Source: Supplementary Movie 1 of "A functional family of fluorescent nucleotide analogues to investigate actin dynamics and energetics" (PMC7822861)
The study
The authors test whether ATP analogues carrying a fluorescent dye can be used to follow actin and its bound nucleotide. They use purified proteins in vitro, with no cells: rabbit muscle actin and yeast profilin.

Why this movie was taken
It is part of the single-filament imaging tests. Actin monomers carrying ordinary ATP (0.4 µM, 7.5% labelled with Alexa-568, magenta) were mixed with profilin (0.8 µM) and the dye-linked nucleotide ATP-ATTO-488 (0.25 µM, green) in a buffer that triggers polymerization, so the analogue was added as polymerization was started. Magenta reports labelled actin; green reports the nucleotide analogue. The sample sits between passivated glass surfaces and is imaged by TIRF microscopy, which shows what lies close to the glass. Single two-colour merged view. Total elapsed time is 30 min over 181 frames, so about 10 s per frame if evenly spaced. No clock or scale bar is visible in the supplied frames.

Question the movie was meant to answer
Does the fluorescent nucleotide appear on actin filaments as they assemble, where and when, and does filament growth change over the recording?

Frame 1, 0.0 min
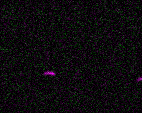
Purified actin monomers are assembling into filaments here, and assembly began before recording. Each monomer holds one nucleotide in a deep cleft. From other work, making a new nucleus is slow, while adding monomers to an existing barbed end is fast. At 0.4 µM, actin is above the barbed-end critical concentration (about 0.1 µM, PMC3181223) but below the pointed-end one (about 0.6 µM), so growth should come from the barbed end. Profilin caps the barbed face of free monomers, which suppresses new nuclei and pointed-end addition but still lets ATP-actin join barbed ends at a similar rate (PMC3181223), and it can speed nucleotide exchange on monomers. After assembly, ATP is hydrolysed, phosphate leaves slowly, and subunits inside the filament barely exchange nucleotide.

The test is therefore one of route. ATP-ATTO-488 could load onto monomers and be built in along the new segment, or it could bind at an exposed filament end.

At this moment one short Alexa-568 filament lies near the glass and part of another enters at the field's edge, while the close-up region holds hardly any. The first is already several times longer than the optical blur, so it probably nucleated minutes ago. Neither carries analogue signal above background, so any nucleotide incorporated so far is below detection. Which end of the filament is barbed cannot be told until it grows.

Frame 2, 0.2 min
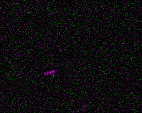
The filament has mainly swivelled rather than measurably grown. It stays in the same place at nearly the same length, but has tilted and straightened slightly, as expected if thermal motion moves a short polymer that is only loosely held near the passivated glass. The small dimming of its Alexa-568 signal probably reflects that motion within the thin TIRF layer, not loss of subunits.

Undetectable growth is not evidence of stalling. With rate constants from other work, 0.4 µM actin should add at most about 3 subunits per second at the barbed end, or roughly 80 nm in 10 s, which is below optical resolution.

The second filament at the field's edge is no longer visible; it probably swung out of view or away from the glass. ATP-ATTO-488 still shows no signal on the filament distinguishable from noise, and polarity remains unknown.

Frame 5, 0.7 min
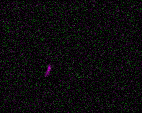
The filament is pivoting as a stiff rod rather than visibly elongating. It turned by roughly 60° in a single frame interval, then kept nearly the same steep orientation through 0.7 min. One end shifted much less than the other, so the filament is probably held near that end, with thermal motion swinging the rest. A free filament of a micron or so would reorient within seconds, so the settled angle suggests a further transient contact with the passivated glass. It stays nearly straight because actin's persistence length, about 10 µm in other work, is probably well above the length of this short polymer.

Any lengthening is within the blur of its ends. Even the maximal rate estimated earlier would add only about 240 nm in 30 s, so slow growth remains possible, and the anchored end cannot be assigned as barbed or pointed. No new filament has persisted nearby, consistent with slow nucleation in profilin. ATP-ATTO-488 shows no stable signal on the filament, including its ends.

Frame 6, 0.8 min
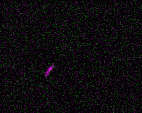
The filament is still swivelling about one held end, with no clear sign of elongation. That end has stayed within its own blur since 0.7 min while the other swung by about 15°, so a tether to the glass near one end explains the motion better than drift of the whole polymer. The second contact proposed at 0.7 min has either let go or was never firm.

The Alexa-568 filament looks perhaps a tenth longer, and the extra length lies mostly toward the free end. One barbed-end growth step of at most about 80 nm could contribute, but so could the free end dipping closer to the glass, where TIRF excitation is stronger. Only lengthening that persists would show growth and reveal polarity.

For the first time ATP-ATTO-488 rises above the surrounding noise along the filament, more on the free half than on the held half. One weak frame only hints at bound analogue; it must recur to count.

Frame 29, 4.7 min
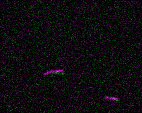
The first filament is now clearly elongating, and ATP-ATTO-488 marks its newer part. Its tethered end stays nearly in place while the free end extends progressively, making the filament roughly 50–60% longer since 0.8 min. The free end is therefore probably barbed, which resolves the polarity left open earlier.

The analogue is weak but above noise on the outer half in several frames from 1.3 min, and from about 3.0 min it is strong there in every frame, reaching the growing tip; the older, tethered part stays near background. Its sideways offset is about the same on both filaments and mostly reflects a fixed shift between the two channels. A stretch rather than a tip spot favours incorporation of analogue-loaded monomers over binding only at the end. The older part probably assembled from ATP-actin before much analogue had exchanged onto monomers, and its subunits exchange little.

A second short filament drifts in from 1.0 min, settles by 3.3 min and lengthens slightly; by 4.7 min it carries analogue more strongly toward one end, supporting the same interpretation.

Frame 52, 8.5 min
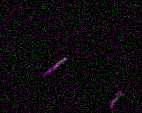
Both held filaments keep elongating, and ATP-ATTO-488 still marks mainly the younger part, as expected if analogue-loaded monomers keep joining at the barbed end. The first filament's older end stays anchored while its free end advances, adding about 40% to its length since 4.7 min; growth shows no sign of slowing. The second lengthens by a similar fraction, although it swings upright and its base jumps to a new contact at about 5.7 min, so its tether is weaker. Analogue recurs over the first filament's outer half, while the older segment stays near background, so inward spread by exchange within the polymer is not evident.

The first filament bows sharply at 5.3 min and again more gently at 7.2–7.8 min, then straightens: probably thermal bending, perhaps with brief surface contacts. Another short filament, already carrying analogue, appears at 5.2 min, moves between positions and is gone by 7.2 min, probably diffusing away rather than depolymerizing.

The analogue's sideways offset falls on the same side of every held filament, so channel misregistration explains it better than motion. Allowing for it, analogue runs all the way to the growing tip.

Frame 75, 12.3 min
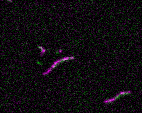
Barbed-end growth continues at a nearly steady absolute rate. The first filament's anchored end stays put while its free end advances, adding about as much length as in the preceding interval, although this is now only about a quarter of the whole. Monomer addition depends on free actin concentration, not filament length, so the pool is probably little depleted. ATP-ATTO-488 marks the middle and outer parts, while the older base stays near background and hardly changes in length, favouring incorporation over inward exchange.

The second filament pivots by 9.2 min; one end then holds while the analogue-rich opposite end extends, making that end probably barbed too. The first filament's outer part bends one way, sharply at 9.5 min, then the other way from about 10.5 min, consistent with thermal bending plus transient surface contacts.

New short filaments visit from 9.2 min; one persists from 11.7 min with analogue over much of it, suggesting later assembly from better-loaded monomers. By 12.3 min others move beside it and one touches it. For moving ones, the widely separated signals probably reflect diffusion between channel exposures.

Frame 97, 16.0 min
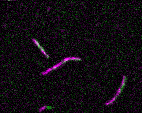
Two short filaments join end to end, a probable annealing event that creates the third held filament. At 12.5 min a second piece lies near the settled one; at 12.7 min the two are in line with a narrow gap; at 12.8 min one continuous filament spans both lengths. Its Alexa-568 signal is close to the sum of the pieces, and monomer addition is far too slow to fill the gap in 10 s. It then stays whole, swinging and bowing as one polymer. Annealing of short actin filaments is known from in vitro work (PMC9252579).

All three held filaments then add actin at similar absolute rates, as expected if growth depends on free monomer concentration and each has one fast-growing end. The first gains under a fifth, the second about a quarter, and the joined one about a third between 13.0 and 16.0 min. The monomer pool therefore shows no obvious depletion.

The first filament's bend stays near one place while the part beyond it lengthens, suggesting a second surface contact. The second swings steeply upright by 13.0 min, still held loosely near its base.

ATP-ATTO-488 remains weak in both older bases but covers most of the joined filament, strengthening the case for loaded monomers being built in. That filament's polarity is unclear because it swings. Small, mobile filaments still visit without staying.

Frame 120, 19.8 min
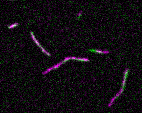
Barbed-end growth remains steady, so free actin still shows no obvious depletion at 19.8 min. All three held filaments add nearly equal absolute lengths, just under a fifth of their earlier length for the first and second and about a third for the shorter third. Continued elongation through analogue-bearing stretches also suggests that built-in ATP-ATTO-488 does not stop further addition, though a control without it would be needed to judge any modest slowing.

The newest stretch of the first filament now carries more analogue than the stretches behind it, so incoming monomers are probably better loaded than earlier ones. Analogue covers most of the third filament and stays weak in the two older bases, with no evident inward exchange.

The first filament lengthens beyond its fixed bend. The second now bends at a nearly fixed place too, probably a new surface contact, and its analogue-bearing outer part extends. The third filament's polarity is becoming clearer: one end roughly holds while the end farther from the first filament advances, so that end is probably barbed, although some sliding remains possible.

Short analogue-bearing filaments continue to diffuse in. One lingers near the first filament's tip from 18.0 min and meets it almost end to end at 19.3–19.7 min, then turns away by 19.8 min without joining.

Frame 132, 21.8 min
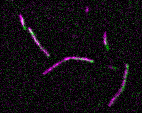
Free actin still feeds barbed-end growth at about the same rate. All three held filaments add similar lengths in this shorter interval, roughly a tenth for the first two and about 15% for the third. The third's end nearer the first filament stays almost fixed while the opposite end advances, strengthening its polarity assignment.

By 21.8 min the bends in the first and second filaments have eased somewhat but still sit where they were. The mid-length surface contacts therefore probably hold, with thermal motion changing how sharply each polymer bends there.

A mobile filament comes almost end to end with the third at 21.5 min, but a gap remains and it then turns independently. The third's lengthening therefore reflects monomer addition, with no visible annealing here.

ATP-ATTO-488 still covers most of the third filament and stays weak in the two older bases. It leads at the first filament's tip, but actin signal leads at the third's oppositely directed tip, as a fixed channel offset would produce, so this is not evidence of specific end binding.

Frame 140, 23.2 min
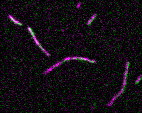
A mobile filament slides over the third filament's growing end and comes away without annealing. From 22.2 min they overlap, and the shared stretch brightens in both signals, as expected for two polymers side by side. The visitor then slips outward, so the overlap shrinks to near end-to-end contact at 22.8–23.0 min, and a clear gap returns at 23.2 min. The third filament's tip is almost where it was, so the brief join was not growth. Their slow sliding suggests weak lateral association or confinement near the glass, though very short-lived end joining cannot be excluded.

A very short Alexa-568 object lands near the field's edge by 22.2 min and stays there without detectable ATP-ATTO-488. It may be a fragment assembled before loading, or an actin aggregate; either way, analogue does not simply stick to all actin.

Barbed-end growth continues in all three held filaments, by roughly 4–5% each, close to end blur, so slowing cannot be claimed. ATP-ATTO-488 keeps its earlier pattern, without visible spread into the older bases.

The second filament bends a little more sharply again by 22.7 min, at the same place as before, so a persistent surface contact is likely there.

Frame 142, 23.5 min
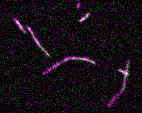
A short, mobile filament comes to lie across the outer part of the second filament, a chance crossing rather than a new branch. It appears there at full length by 23.5 min, whereas barbed-end growth adds at most about 160 nm in 20 s, and this mixture contains no Arp2/3 complex, the usual branch nucleator. One end projects slightly past the second filament, and the crossing brightens in both signals, as expected where two polymers overlap. It is probably the short filament that left view nearby at 23.3 min, though its path was not captured. Both signals along it fit earlier assembly from analogue-loaded monomers.

The visitor that slid along the third filament drifts back and turns until its end lies beside the third's growing tip. A narrow gap persists, so there is still no annealing. Other small filaments also swivel freely.

The held filaments show no lengthening beyond end blur, which is uninformative over 20 s. ATP-ATTO-488 keeps its earlier distribution, with both older bases still weak.

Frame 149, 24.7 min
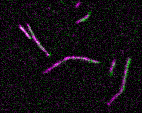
The filament lying across the second one detaches, confirming a chance crossing rather than a branch. Only its end still meets the second filament at 23.7 min; by 23.8 min a gap separates them, and it then swivels freely nearby while the second filament remains intact. The visitor beside the third filament's growing end slips alongside it from 24.3 min, lying nearly parallel at 24.5 min and touching or almost touching its flank at 24.7 min. The two stay distinguishable, so there is no sign of annealing or stable bundling.

The visitor's ATP-ATTO-488-only tip switches from one end to the other at 24.3 min and back by 24.5 min. That fits motion between channel exposures better than analogue binding at one particular end.

Barbed-end addition continues: the first filament's free end advances progressively, adding roughly 5%, with smaller gains in the second and third close to end blur. The older bases remain weak in analogue, so visible exchange into them is still lacking.

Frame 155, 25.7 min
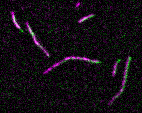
The visitor filament associates with the third filament once more and then lets go, so the Y shape it briefly forms is a contact rather than a branch. It separates at 25.0 min, returns to lie along the third filament's outer flank at 25.2 min, where both signals brighten as expected for overlapping polymers, and by 25.3–25.5 min touches only by one end. It is free and bowed at 25.7 min, with the third filament intact, so there is still no annealing or lasting bundling. Repeated return suggests confinement near the glass or weak lateral attraction.

The third filament bends near its middle from 25.2 min, and the bend outlasts the visitor. It lies where the filament also bent at about 18–19.7 min, so a surface contact at that spot has probably re-formed, perhaps made as the visitor pushed it.

Growth over this minute is small: any gain in the three held filaments is at most a few percent, within end blur. That is too short an interval to claim slowing. ATP-ATTO-488 shows no lasting spread into the older bases.

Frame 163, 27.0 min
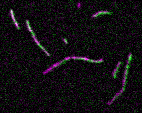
Barbed-end growth is visible again: the free ends of all three held filaments advance, adding roughly 4–6% to each while their bases stay put. The small gains up to 25.7 min were therefore probably measurement blur, and free actin still shows no clear depletion. The first filament's tip also curls slightly, perhaps from thermal bending or a new glass contact.

A very short filament appears between the first and third by 26.2 min and already carries ATP-ATTO-488. It may have nucleated recently from loaded monomers despite profilin, or be a fragment diffusing in; it does not lengthen measurably yet, so its size does not give its age. Its two signals separate completely at 26.8 min and overlap again at 27.0 min, supporting motion between channel exposures.

The third filament's kink relaxes into a smoother arc from 26.2–26.3 min, so its surface contact has loosened for now. The visitor stays separate, and the older bases remain weak in analogue.

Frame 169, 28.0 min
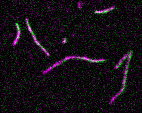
Barbed-end growth continues at its earlier pace: the free ends of the first, second and third filaments advance, adding roughly 4–5% to each while their bases hardly move. The monomer pool still feeds assembly at 28.0 min. The first filament's tip uncurls as it extends, so thermal bending explains the curl better than firm glass contact. The third's mid-length bend, in contrast, returns at its old place at 27.5 min and stays, so a surface contact there probably releases and re-forms.

The short mobile filament beside the second one pivots until, from 27.5 min, one end almost meets that filament near its growing tip. The pair forms a V, but a narrow gap shows at 28.0 min, so this is neither branching nor annealing. The visitor filament near the third jumps and bows by 28.0 min, while its ATP-ATTO-488-only tip switches ends again, as expected from motion between channel exposures.

The very short filament tumbles in place without clear lengthening, although the held filaments' rate should have added a visible fraction, so it probably lacks a freely growing barbed end. Both older bases remain weak in analogue.

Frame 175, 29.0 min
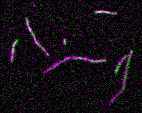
Barbed-end growth is barely resolvable over this minute. The first filament's free end may have gained about 1–2%, while any gain in the second and third is within end blur. That is less than in the previous minute, but similar small gains around 25.7 min proved temporary, so it is not evidence that free actin is running out.

Mostly thermal motion is visible. The visitor slides away alongside the third filament, from beside its outer part toward the level of its base, ending roughly one of its own lengths from where it began. The two part unchanged, so their earlier contacts left no stable bond. The Alexa-568 object without analogue leaves its place after about 28.3 min, having shown no growth.

The short filament beside the second keeps one end at or near that filament's tip while its other end swings. This suggests a glass tether or weak association there, although a narrow gap at 29.0 min again argues against a branch. The very short filament still tumbles without clear lengthening, its two signals briefly separating at 28.2 min.

ATP-ATTO-488 remains weak in both older bases, so visible exchange into assembled subunits is still absent.

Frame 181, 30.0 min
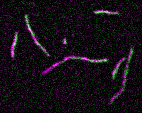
Barbed-end growth is again resolvable, so free actin still feeds assembly at 30.0 min and the small gains up to 29.0 min were probably measurement blur. The second and third filaments' free ends advance by roughly 5–6%, the first's by about 2%, while their bases nearly hold. A shorter filament, lying roughly in place beyond the first's tip side, lengthens by about a tenth mainly at one end: a similar absolute gain, as expected if free monomer, not filament length, sets the rate.

The short filament beside the second meets its tip at 29.3–29.7 min, then swings away with a gap, confirming contact rather than branching or annealing. The very short filament still tumbles without lengthening; its ends may be blocked or damaged.

ATP-ATTO-488 covers most of the third filament but stays weak in both older bases. Along the first filament it climbs from nothing at the base to its highest level in the stretch built last, a record of monomers that arrived with more and more analogue. Across 30 min, this favours incorporation with loaded monomers over exchange within filaments, without excluding weak end binding or modest slowing by the analogue.

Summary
Purified actin monomers join filament barbed ends at a rate set by free monomer concentration, and each brings the nucleotide held in its cleft. Profilin still permits this addition while suppressing nucleation, as known from other work. At 0.0–0.8 min one short Alexa-568 filament pivots without clear growth, and ATP-ATTO-488 is only hinted at by 0.8 min. Weak analogue recurs on its outer half from 1.3 min and is strong there from about 3.0 min; by 4.7 min the filament is elongating at its free, probably barbed end. A second filament settles by 3.3 min. A third forms at 12.8 min when two short, analogue-bearing filaments join end to end, probably by annealing.

All three keep lengthening to 30.0 min at rates that agree within about 15%, so the monomer pool shows no obvious depletion. The first reaches six to seven times its starting length, while its base stays free of detectable analogue and each later stretch is built with more. Thermal motion and recurring glass contacts bend the filaments. Apart from the one joining, visitors touch, slide and separate, and no branches form.

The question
The movie answers most of it. Fluorescent nucleotide clearly appears on filaments as they assemble, along the stretch added since the analogue was present rather than only at the tip. On the first filament, signal in the newest stretch rises about 2.5-fold between roughly 4 and 28 min while actin signal stays similar, as expected if monomers gradually swap ATP for the analogue before joining. The base stays at background throughout, so exchange inside the polymer is not seen. The paper's companion movie agrees: a bleached stretch of an analogue-labelled filament shows no evident recovery over 15 min while its end keeps growing. A fixed channel offset explains most analogue-only edges on held filaments, and weak end binding cannot be excluded. Growth is nearly steady, with no clear slowing. Whether the analogue slows growth needs a control without it. The nucleotide's hydrolysis state is not shown.

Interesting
1. The first filament works as a timeline of monomer loading: analogue is absent at the base and highest in the last-built stretch. Stretches already built keep most of their signal but lose roughly 10–35% while Alexa-568 holds, so bleaching or slow nucleotide loss is added. Moderate confidence. Test: preload actin with analogue, which should flatten the gradient, and vary exposure.

2. Two short filaments annealed at 12.7–12.8 min, yet later end contacts, at 19.3–19.7 and 22.8–23.0 min, did not. Joining needs a barbed end to meet a pointed end in line, so two barbed ends may have met in the failures. Moderate confidence for the joining, low for the reason. Test: mix filaments grown in two colours with marked polarity.

3. Mobile filaments also lengthen: the visitor near the third and the one beyond the first's tip are clearly longer at 30.0 than at 25.7 min. Glass tethering therefore probably has little effect on barbed-end growth. Moderate confidence, because identities rely on tracking. Test: compare growth rates across tether densities.

4. Two small objects do not grow: the very short filament from 26.2 min, which carries analogue, and one that sits from 22.2 to about 28.3 min without any. Their barbed ends may be blocked or damaged, or they may be aggregates. Low confidence, because both are near the resolution limit. Test: track many such particles at higher resolution, with fresh monomer, differently labelled, added later.

